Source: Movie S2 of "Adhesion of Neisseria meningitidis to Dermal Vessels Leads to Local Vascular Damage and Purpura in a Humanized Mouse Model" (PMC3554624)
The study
The authors graft thin human skin onto immunodeficient SCID/Beige mice, so that human dermal microvessels join the mouse circulation, then inject the human-specific bacterium Neisseria meningitidis into the bloodstream and study what happens in the graft.

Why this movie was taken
It is intravital spinning-disk confocal imaging of the graft in a live, anaesthetised mouse, about 30 min after intravenous injection of 10^7 CFU of bacteria. The bacteria express GFP (green); the strain is serogroup C isolate 8013, presumably wild type, as no mutant is named for this movie. Human vessel endothelium is labelled with injected rhodamine-UEA lectin (red), which marks human endothelial cells. The caption lists no blood plasma label. Single panel, 17 frames; the printed clock runs from 0.00 to 9.12 s, so frames are about 0.57 s apart if evenly spaced. Scale bar 50 µm.

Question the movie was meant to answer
Where are the bacteria relative to the human vessels early after injection, are they single or grouped, and do they move or stay in place over these seconds?

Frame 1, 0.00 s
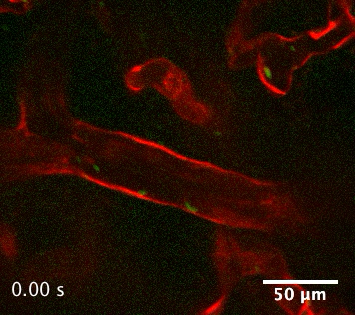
The graft's human dermal microvessels carry mouse blood, and their endothelium forms the surface that *N. meningitidis* meets about 30 min after entering the bloodstream. UEA lectin binds sugars on human endothelium, so the paired lines along the central vessel are its two walls in optical section, roughly 35 µm apart. Broader, hazier patches are probably endothelium cut tangentially or out of focus. The lumen is dark because plasma and blood cells are unlabelled, so flow can be judged only from what the bacteria do.

In other work, meningococci attach to human endothelium through type IV pili, most readily where shear is low, and then multiply into microcolonies. Here the question is whether early bacteria are holding on or passing by.

GFP bacteria are already in these vessels, sparse and scattered. Two foci lie against the luminal side of one wall of the central vessel, one or two fainter ones sit near its branch point, and another lies beside the wall in a pocket of a neighbouring vessel. The brightest foci span several micrometres, more than one diplococcus of about 2 µm, suggesting small groups, though blur or motion could enlarge single cells. Contact with the wall suggests adhesion, but only persistence over the coming seconds can show it.

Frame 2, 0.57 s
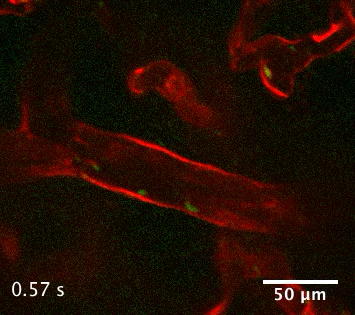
The bacteria are staying put, which is the first evidence that they are held rather than passing by. Both foci along the central vessel's wall, the one near its branch point and the two in the neighbouring vessel keep their places to within about 1 µm over 0.57 s. Blood in perfused microvessels of this size typically moves at hundreds of micrometres per second, so free bacteria should have gone far downstream. Adhesion, probably through type IV pili, fits best, but stalled flow is not excluded because no passing cell or bacterium shows that blood is moving.

The endothelial walls in several vessels have shifted together by about 2 µm, which fits breathing or pulse moving the graft, with the two channels perhaps captured at slightly different moments. The altered gaps between foci and wall therefore do not show detachment. The foci keep their several-micrometre size, so streaking by flow is a less likely cause and small groups are more plausible.

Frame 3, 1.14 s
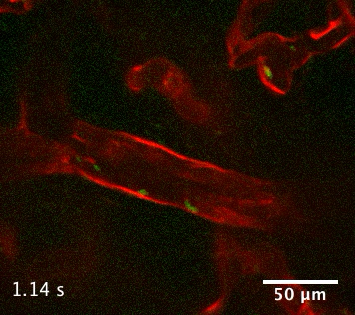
The bacteria are still held at about 1.1 s while the graft tissue swings back beneath the microscope. The endothelium of separate vessels returns together by roughly 2 µm, ending within about 0.3 µm of its 0.00 s position, so its first shift was a reversible tissue movement such as breathing or pulse. The two groups along the central vessel's wall, the one near its branch point and the two in the neighbouring vessel all stay within about 1 µm of where they were.

Bacteria fixed to a moving wall should travel with it, yet foci in separate vessels all stay still. Separately timed channels therefore remain the likeliest explanation, rather than sliding along the endothelium. The hazy vessel's wall has also softened since the start, as if the section now lies at a slightly different depth.

A second faint focus at the branch point is clearer in the same place, so it is probably another resident rather than a new arrival. The elongated group farther from the branch point stays about 10 µm long, supporting several bacteria held together. No bacterium is seen passing, so flow is still unproven.

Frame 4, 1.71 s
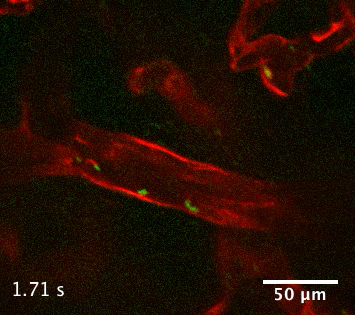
The bacteria are still held in place after 1.7 s, as the endothelium swings out by roughly 2 µm a second time, toward its 0.57 s position. Both groups along the central vessel's wall, the pair of foci at its branch point and the two in the neighbouring vessel move by under 0.5 µm. As before, this relative offset is better explained by channel timing than by sliding along the wall.

Most of the central vessel's bacteria now look brighter and crisper, probably because tissue motion has brought them closer to focus, since growth or new GFP would take many minutes. The sharper view shows the group farther from the branch point as a bent, uneven chain about 10 µm long, strengthening the case for several bacteria together. The brighter branch-point focus is about 5 µm long with blur included, so it may be only one or two diplococci. The swing brings a short strip of lectin-labelled endothelium up beside it, though the channel offset makes contact uncertain.

A faint signal now lies just outside the neighbouring vessel's wall, but one frame cannot separate a passing bacterium from noise or a focus change. Flow remains unproven.

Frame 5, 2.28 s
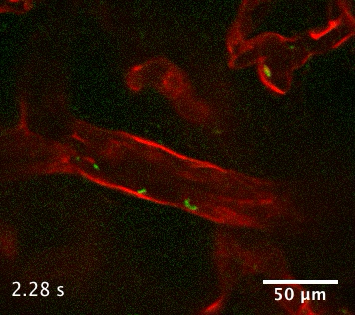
The bacteria remain held through 2.3 s while the endothelium swings back by about 2 µm, again to almost its 0.00 s position. The out-and-back pattern has now repeated, which fits a rhythmic movement such as breathing. The foci in both vessels keep their arrangement and move back with the wall by about 0.5-1 µm. This shared drift suggests that they ride with the graft tissue, although the smaller displacement still points to a channel-timing offset.

The group farther from the branch point now resolves as a hooked chain about 10 µm long, and its neighbour as a slim rod-like group of about 6 µm lying along the wall. Both look like a few meningococci side by side, with changes in outline probably due to focus.

The larger focus in the neighbouring vessel's pocket gives signal in both channels, and its lectin-channel signal is about half as strong again as at 0.00 s although the wall is back in the same place. It may be bacteria pressed against endothelium or an autofluorescent structure. The faint signal outside that vessel's wall persists near its earlier place, weakening the passing-bacterium reading. No bacterium is seen travelling in the lumen, so flow remains unproven.

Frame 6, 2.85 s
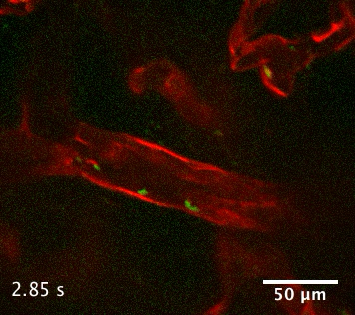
The bacteria are still held at 2.85 s, with both wall groups, the branch-point pair and the two foci in the neighbouring vessel keeping their arrangement. The endothelium swings out by about 2 µm for the third time, and the foci follow in the same direction by only about 0.5 µm. The shared direction again fits bacteria carried by moving tissue, with the offset probably from channel timing.

The group nearest the branch-point pair looks blockier and the farther one more like a thick diagonal chain about 10 µm long. Both had looked slimmer while the tissue was in its other position at 2.28 s, so reshaping this fast is probably tissue motion and focus, not bacteria joining or leaving. The strip of endothelium again comes up beside the brighter branch-point focus, as it did at 1.71 s.

Very faint specks just outside the central vessel's opposite wall recur in the same places, as does a spot beyond the end of the hazy vessel, which gives signal in both channels. They are therefore unlikely to be noise or passing bacteria. Autofluorescent tissue is plausible, especially for that spot, but bacteria in out-of-focus or unlabelled mouse vessels cannot be excluded. Flow remains unproven.

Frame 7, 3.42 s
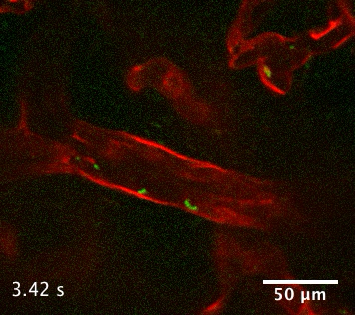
The bacteria remain held at 3.42 s as the endothelium swings back by roughly 2 µm to almost its 0.00 s position. Both wall groups in the central vessel, its branch-point pair and the two foci in the neighbouring vessel follow by about 0.5 µm. That offset still fits separate channel timing better than sliding.

The group farther from the branch point is now sharper, a hooked, uneven chain about 10 µm long like the one at 2.3 s. Its return to that outline when the tissue is back in the same position supports the view that its thicker shape at 2.85 s came from focus or tissue motion, and it still looks like several meningococci.

The larger focus in the neighbouring vessel's pocket keeps its signal in both channels even though the adjacent wall has shifted. Simple overlap with that wall is therefore less likely, and an autofluorescent or lectin-binding structure more plausible, although bacteria against endothelium remain possible.

The dual-channel spot beyond the hazy vessel has dimmed almost in place, probably by leaving focus. Flow remains unproven.

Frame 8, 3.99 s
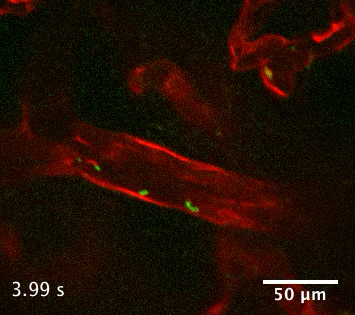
The bacteria are still held at 3.99 s, and they move with the tissue that carries them. Both wall groups in the central vessel, its branch-point pair and the two foci in the neighbouring vessel all shift together by about 1 µm, in the same direction as the endothelium, which swings out again by roughly 2 µm. Foci in separate vessels moving in step point to breathing or pulse displacing the whole graft, because crawling or rolling bacteria would move independently along their own walls. The smaller bacterial shift still fits separate channel timing.

The farther group keeps its hooked outline, about 10 µm long, for a second consecutive frame, consistent with several meningococci held together. Its GFP signal is now about twice that at 0.00 s, while the neighbouring vessel's larger focus has barely changed. Four seconds is far too short for growth, so the central vessel's bacteria have probably settled closer to focus.

The dual-channel spot beyond the hazy vessel has brightened again near its earlier place, supporting a fixed structure that moves in and out of focus. The larger pocket focus keeps both signals, so its identity stays open. No bacterium is seen travelling, and flow remains unproven.

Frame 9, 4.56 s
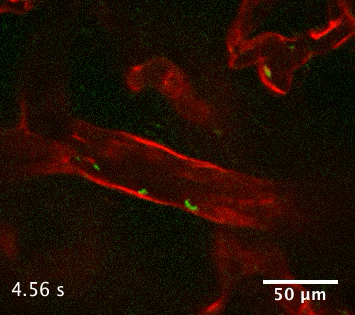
The bacteria remain held at 4.56 s, halfway through the clip, and the endothelium is back within about 0.5 µm of its 0.00 s position. It has now gone out and back four times, once every two frames. Both wall groups in the central vessel, its branch-point pair and the two foci in the neighbouring vessel return with it by just under 1 µm, while the endothelium moves roughly 2 µm. That again fits carriage by moving graft tissue.

The group nearest the branch-point pair touches the labelled wall, as it did when the wall was last in this position, so the offset between channels can close that gap without any new attachment. The farther group keeps its hooked outline for a third frame, while its neighbour looks more stepped, consistent with a few meningococci clustered side by side.

The hazy vessel's endothelium again sharpens into a ring around a darker centre, probably a bend of a small vessel cut across. It had blurred while the tissue was displaced at 3.99 s, so each swing probably changes depth as well as position. The dual-channel spot beyond it stays bright, and the faint specks outside the central vessel persist. No bacterium is seen travelling, so flow remains unproven.

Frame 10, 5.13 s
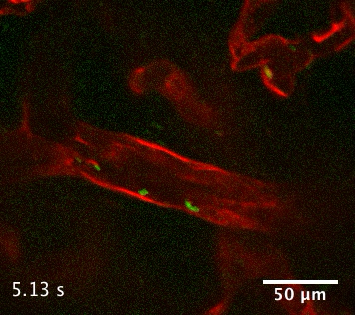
The bacteria are still held at 5.13 s. Both wall groups in the central vessel, its branch-point pair and the two foci in the neighbouring vessel move together by about 0.5-1 µm in the same direction as the endothelium, which swings out by roughly 2 µm once more. That again fits carriage by moving graft tissue, with separate channel timing explaining the smaller bacterial shift.

The farther group's hook has partly straightened into a notched chain about 10 µm long, probably through focus, and it still looks like several meningococci.

In the neighbouring vessel, the lectin-channel part of the pocket focus is a body distinct from the wall, and it moves about 2 µm with the wall while the GFP part moves less. Its lectin share rises slightly in this position, as at 3.99 s. The body therefore probably belongs to, or is attached to, the vessel wall, whereas simple overlap with the wall line would not explain it. The faint signal outside that vessel persists while the labelled wall nearly meets it, so its apparent position outside the vessel may reflect channel offset, and a wall-associated bacterium is possible.

No bacterium is seen travelling, so flow remains unproven.

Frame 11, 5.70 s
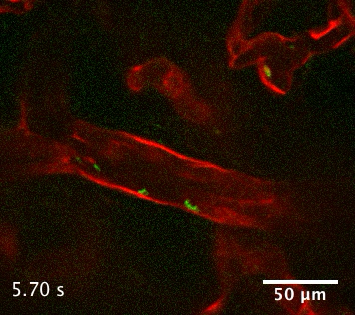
The bacteria are still held at 5.70 s. Both wall groups in the central vessel, its branch-point pair and the two foci in the neighbouring vessel move together by under 1 µm, in the same direction as the endothelium, which swings back by roughly 2 µm to near its 0.00 s position. As before, moving graft tissue probably carries them, with channel timing explaining the mismatch.

The farther group has regained its hooked, lobed outline of about 10 µm, so its straightening at 5.13 s was probably focus rather than rearrangement. Its neighbour again looks stepped and meets the labelled wall, consistent with a few meningococci side by side.

In the neighbouring vessel, the wall has moved away from the larger pocket focus and the lectin-labelled body has moved with it, leaving the GFP signal slightly more prominent. The body keeps most of its lectin-channel signal, so bacteria wrapped or pressed against endothelium and an autofluorescent structure both remain possible.

No bacterium is seen travelling, so flow remains unproven.

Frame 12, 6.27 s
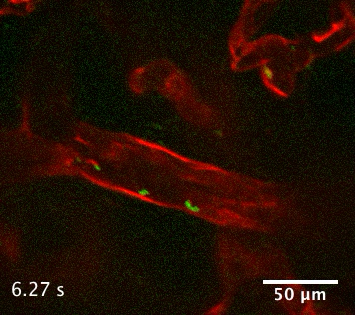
The bacteria are still held at 6.27 s. Both wall groups in the central vessel and its branch-point pair move by about 0.5 µm and the two neighbouring-vessel foci by under 1 µm, while the endothelium swings out by roughly 2 µm in the same general direction. This is the same excursion seen in every second frame so far. It still fits bacteria carried by moving graft tissue and imaged at a slightly different moment from the lectin.

The swing once more brings a short strip of labelled endothelium up against the brighter branch-point focus, as it did at 1.71, 2.85, 3.99 and 5.13 s. The bacterium may be attached there, perhaps at the fork, but a contact that comes and goes with every swing cannot show it.

In the neighbouring vessel, the lectin-labelled body in the pocket again moves with its wall and overlaps the GFP focus more, as at 5.13 s. The repeat shows that the degree of overlap depends on the channel offset, without settling the focus's identity.

The farther group keeps its hooked outline, consistent with several meningococci together. No bacterium is seen travelling, so flow remains unproven.

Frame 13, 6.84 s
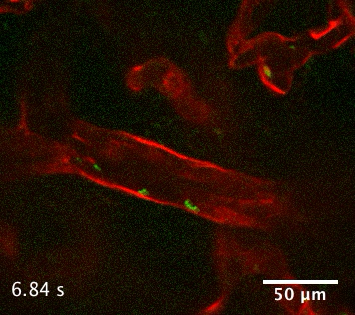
The bacteria are still held at 6.84 s. Both wall groups in the central vessel, its branch-point pair and the two foci in the neighbouring vessel move by about 0.5 µm, while the endothelium swings back by roughly 2 µm to its usual resting position, still consistent with graft motion and separate channel timing.

The central vessel's bacteria look slightly dimmer and more ragged together, their peaks down by about a tenth, and the faint specks outside the vessel fade too. A small depth change is the likeliest cause, since detachment would not dim separate groups at once. The farther group's hook looks partly filled in but keeps its length of about 10 µm, consistent with the same few meningococci slightly out of focus.

The strip of endothelium beside the brighter branch-point focus has dimmed and drawn away, as it does each time the tissue swings back. The focus itself stays in place, so it is still held, but to which surface is unclear. No bacterium is seen travelling, and flow remains unproven.

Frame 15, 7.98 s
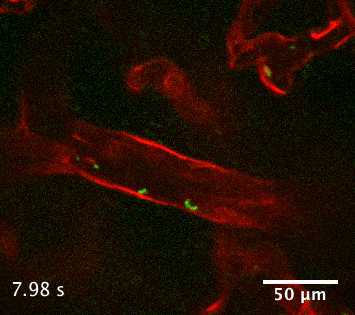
The bacteria are still held at 7.98 s, and the tissue beneath them has again moved out and back. This time the endothelium shifts by only about 1.2 µm by 7.41 s, roughly half its usual excursion, then returns almost to its 6.84 s position. Both wall groups, the branch-point pair and the neighbouring-vessel foci end within about 1 µm of where they were. Repeated reversible motion fits breathing. A full cycle every two frames would be about 53 per minute, but sampling every 0.57 s could make a faster rhythm look this slow.

The central vessel's bacteria are crisp again, so their slightly dim, ragged look at 6.84 s was a passing effect of focus or tissue motion, not loss of cells. The farther group is now a smooth hook about 10 µm long, and its neighbour a compact group of about 5-6 µm, both still consistent with several meningococci. The endothelial strip came only partway toward the brighter branch-point focus before drawing back, in keeping with the smaller swing, so its approaches reflect motion and channel offset rather than new attachment. No bacterium is seen travelling, and flow remains unproven.

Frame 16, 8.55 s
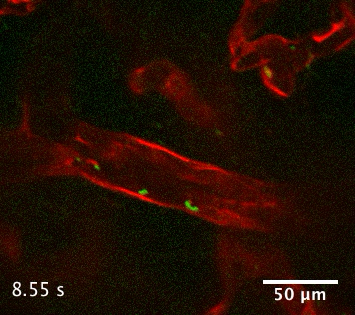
The bacteria are still held at 8.55 s, as the graft makes a full swing again. Both wall groups, the branch-point pair and the neighbouring-vessel foci move by about 0.5 µm, while the endothelium shifts roughly 2 µm. The farther group keeps its hooked form, about 10 µm long, and its neighbour stays compact, both consistent with several meningococci. The endothelial strip again meets the brighter branch-point focus, a repeat that fits motion and channel offset rather than new attachment.

In the neighbouring vessel, a short stretch of wall beside the faint outside signal now gives signal in both channels. The dual-channel spot beyond the hazy vessel brightens at the same time, so a small depth change probably brought both into focus. The faint signal therefore looks more wall-associated than at first, but it could be bacteria on endothelium or autofluorescent tissue along the wall; a new arrival is less likely. No bacterium is seen travelling, and flow remains unproven.

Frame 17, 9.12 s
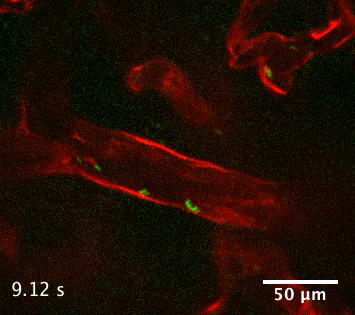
The bacteria are still held at 9.12 s, the end of the clip. The endothelium swings back by roughly 2 µm and ends about 0.5 µm from its 0.00 s position. Both wall groups, the branch-point pair and the neighbouring-vessel foci move by only about 0.3 µm and, unlike in recent swings, do not follow the wall back. Their coupling to the imaged wall therefore varies, which fits graft motion sampled by separately timed channels better than crawling.

The short dual-signal stretch of the neighbouring vessel's wall has faded, and the dual-channel spot beyond the hazy vessel is dimmer. That supports a passing depth change and argues against a new arrival.

Over about 9 s, then, the clearest bacteria stayed beside the endothelium in small groups while the tissue rocked out and back every second frame. The farther chain, about 10 µm long, is probably several meningococci, whereas the branch-point foci may be single diplococci. Adhesion, probably through type IV pili, is the best reading, but with no bacterium seen travelling, this clip cannot show that they resist flowing blood, nor whether the groups arrived together or grew in place.

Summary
Human dermal vessels in the graft carry mouse blood, so their endothelium offers circulating *N. meningitidis* a human surface. Throughout 0.00-9.12 s, GFP bacteria stay beside lectin-labelled endothelium: two groups along one wall of the central vessel, a pair of foci near its branch point, and two foci in a neighbouring vessel. They end within about 1 µm of where they began.

The endothelium itself rocks out by about 2 µm and back in every second frame (only about 1.2 µm at 7.41 s), ending about 0.5 µm from its start. This fits breathing, at about 53 cycles per minute if the sampling does not disguise a faster rhythm. The bacteria barely follow at first, then mostly move with it by 0.5-1 µm, probably because the channels were captured at different moments. From 2.28 s the farther group resolves as a hooked chain about 10 µm long. Its outline changes reverse within seconds. Its GFP signal, by contrast, doubles over the first 4 s and stays high, too fast for growth and probably a lasting shift in focus.

Other work shows that type IV pili hold meningococci on human endothelium. Pili probably do so here, but the movie shows neither pili nor flow.

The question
The clearest bacteria lie inside human vessels, beside the endothelium, and stay in place. Comparing 0.00, 4.56 and 9.12 s shows this best, because the endothelium is then in nearly the same position. Some are probably small groups: the hooked chain at 2.28, 4.56 and 9.12 s is too long for one diplococcus. The branch-point foci may be single diplococci. No bacterium is seen travelling.

The movie answers the question partly. Persistence and position near the wall are clear, but the channel offset makes exact contact uncertain, especially at the branch point, where a strip of endothelium meets and leaves the brighter focus with the swings. Cell numbers cannot be counted. Another movie of the study shows blood cells moving through a human graft vessel, so such vessels can be perfused, but flow in these ones is not shown. Adhesion against moving blood is inferred, and a fast bacterium could be missed at 0.57 s sampling.

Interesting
1. Both central-vessel groups sit along the same wall of a vessel about 34 µm wide, while the opposite wall has no comparable group on its luminal side, and other foci lie near a branch and in a pocket. Initial binding is reported to need shear below about 0.5 dyn/cm² [PMC2642725], whereas average wall shear in human vessels of this graft model is about 3 in venules and 16 in arterioles [PMC12711198]. Locally or briefly slow flow may therefore favour attachment. Confidence is low with so few foci; map many vessels with a plasma tracer or flowing beads and compare attachment with measured shear.

2. The farther group is an open, hooked chain rather than a compact colony. In the same graft model, aggregates formed by growth become apparent after about 2 h [PMC8316345], so at 30 min several cells may have arrived together or settled side by side. Shear tends to break up aggregates in blood, which favours single cells or small clusters [PMC2642725]. An elongated form is likely, its origin unknown; inject a mix of two differently labelled strains, and follow groups for an hour to see whether they are clonal.

3. The larger pocket focus gives signal in both channels from early in the clip. Its lectin-channel part is a body distinct from the wall line that moves about 2 µm with the wall, so simple overlap does not explain it. It may be bacteria held in endothelial membrane, since meningococci raise membrane projections around themselves in culture [PMC2642725], or lectin-binding material or an autofluorescent cell. Confidence in any one is low; image uninfected grafts, take z-stacks with simultaneous channels, and stain for meningococci and phagocytes.

